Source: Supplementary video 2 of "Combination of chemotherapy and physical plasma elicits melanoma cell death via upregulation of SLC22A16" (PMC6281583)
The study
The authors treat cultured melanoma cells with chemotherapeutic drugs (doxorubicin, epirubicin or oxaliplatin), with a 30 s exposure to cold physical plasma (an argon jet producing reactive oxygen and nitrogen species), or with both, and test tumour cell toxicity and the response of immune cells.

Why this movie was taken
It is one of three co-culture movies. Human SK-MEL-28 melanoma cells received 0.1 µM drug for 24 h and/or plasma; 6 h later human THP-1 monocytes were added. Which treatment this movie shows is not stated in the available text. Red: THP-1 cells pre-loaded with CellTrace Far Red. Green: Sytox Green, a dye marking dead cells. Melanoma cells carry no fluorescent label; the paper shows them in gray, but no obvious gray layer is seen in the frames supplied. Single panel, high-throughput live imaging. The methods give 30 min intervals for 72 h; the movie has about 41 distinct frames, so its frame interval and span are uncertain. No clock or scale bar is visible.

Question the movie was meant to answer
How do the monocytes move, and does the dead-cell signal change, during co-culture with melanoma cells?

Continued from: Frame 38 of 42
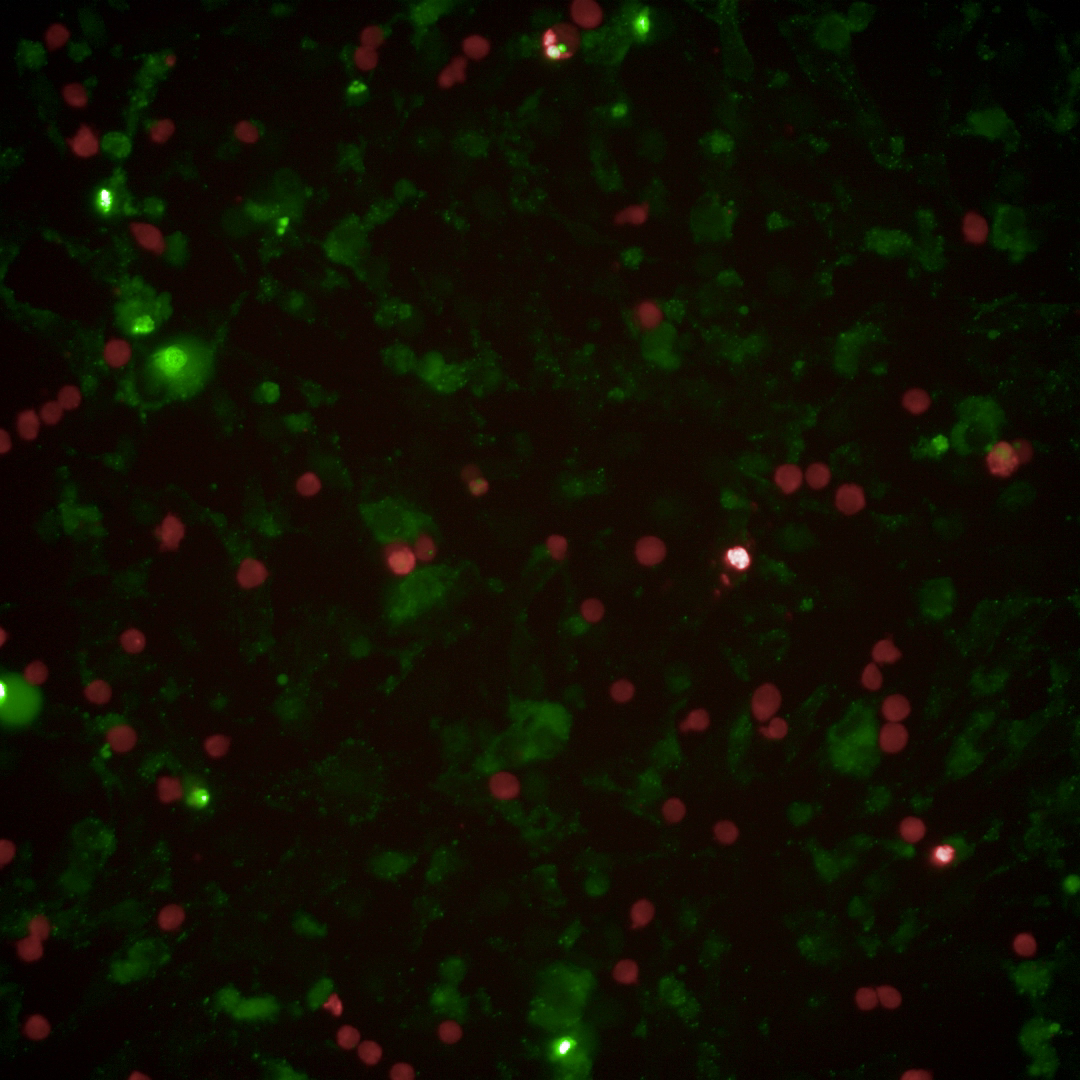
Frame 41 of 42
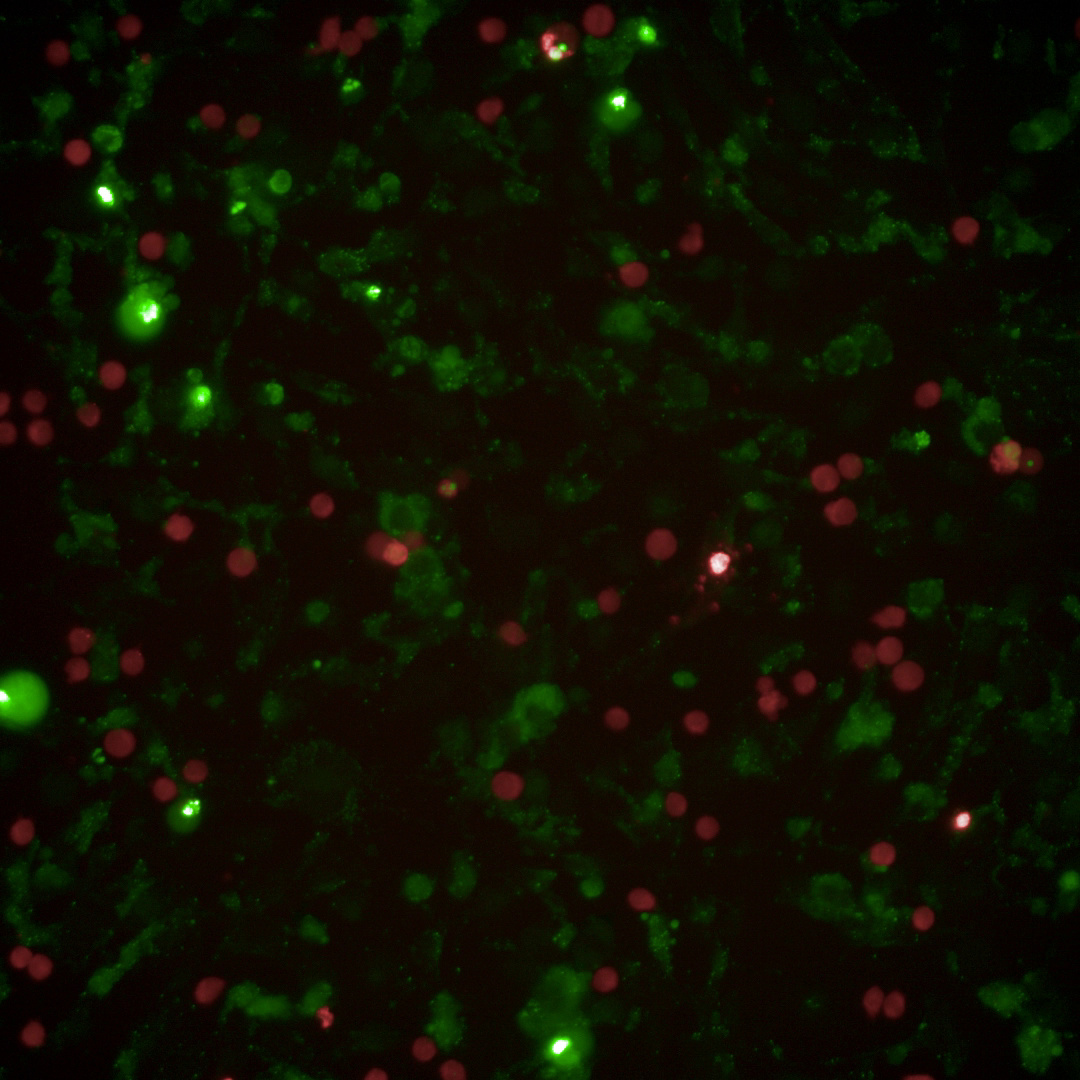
Cells are now failing at several sites, in different stages of death. On the left, the small lobed melanoma body develops a sharp, multi-lobed Sytox core and then a smooth, rounded halo, consistent with nuclear fragmentation followed by membrane ballooning. Its larger neighbour first shows a compact spot with a rounded balloon beside it again, so the balloon had not finally ruptured at frame 38; only afterward does it shrink and dim, through collapse or focus loss. Near the top, a faint body steadily brightens to an intense core inside a swollen halo, and a compact spot appears below the upper-left remnants. No monocyte clearly touches either, again favouring earlier treatment injury.

The dead cell of the lower-left trio now swells into a Sytox-filled balloon around a compact core. Its place and its last trace of CellTrace still favour a monocyte, so ballooning is probably not confined to melanoma cells. The large monocyte near the right edge keeps both its CellTrace and its Sytox-positive granules.

THP-1 cells still exchange neighbours. One large monocyte on the right becomes a tight, uneven cluster, from cytokinesis or blebbing. The central monocyte corpse scatters more labelled fragments without visible clearance.

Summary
Unlabelled SK-MEL-28 melanoma cells share the dish with loosely attached THP-1 monocytes. Sytox Green reports failed membranes; CellTrace identifies monocytes. Timing can be given only in frames because the interval is uncertain. Monocytes start round and scattered (frame 1). From frame 4, large spheres repeatedly give way to pairs of smaller cells. The labelled count stays near 44–50 through frame 21, then reaches about 75 at frame 41, while median cell area falls by about 40%. CellTrace also dims, but a large undivided cell fades about as much (a quarter from frame 15 to 41), so dimming alone does not show division. Immigration may contribute to the count. Monocytes extend and retract protrusions (frames 7–19) and make mostly brief contacts.

Melanoma death begins as isolated events. Intense Sytox bodies appear by frame 15, a fragmented nucleus by frame 24, and condensed spots in swollen halos by frames 38–41. Monocytes usually lie apart when a cell first brightens, so earlier treatment injury is the likelier cause, though not proven. At least one monocyte probably dies too, losing CellTrace as it gains Sytox (frames 35–36).

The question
The movie answers partly. Monocytes shift about half a cell diameter per frame at the median, with no shared direction, and net displacement grows over eight frames almost as slowly as in a random walk. Bright corpses move comparably, so drift and jostling explain much of it; a few runs, as at frame 24, look like crawling. Monocytes meet dead cells without sustained gathering: the apparent attraction at frame 30 had dissolved by frame 34. The dead-cell signal does increase: intense Sytox spots outside monocytes rise from about 3 to 17, counting fragments separately. I saw no clear monocyte-led killing. One large monocyte carries Sytox-positive granules from about frame 25, perhaps ingested debris, so interaction cannot be excluded. Without the treatment's identity, untreated and monocyte-free controls, or visible melanoma outlines, neither cause nor treatment effect can be assigned.

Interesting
1. Weak Sytox-channel signal spreads through melanoma-shaped cells, from under 1% to about 14% of the monocyte-free area. One sister co-culture reaches about 11%, but the other only about 1% despite more monocytes, so monocyte number does not explain it. Treatment or display scaling might. It could be slow membrane leakage, stress autofluorescence or drug: doxorubicin itself fluoresces (PMC3338554), mainly at longer wavelengths. Compare dye-free and drug-only wells.

2. Dying cells form smooth Sytox-filled balloons around a compact core (frames 30, 41), including one probable monocyte; the sister movies show them too. This suggests secondary necrosis. Caspase-3 cleavage of gasdermin E can cause ballooning (PMC5216131), but secondary necrosis can also proceed without it (PMC12697764). I am fairly confident of ballooning; the mechanism is a guess. Test caspase inhibition and gasdermin E knockout.

3. Several compact, CellTrace-saturated monocyte bodies persist, and the central one sheds fragments, yet it shows no detectable Sytox. It may be a shrunken cell with an intact membrane or one that has lost its DNA. The speckled body does gain Sytox spots, and could be a corpse or a monocyte holding debris. Nearby THP-1 cells do not visibly clear these bodies, though one carried debris from about frame 24. Test with annexin V, pH-sensitive labelled corpses and THP-1-derived macrophages.

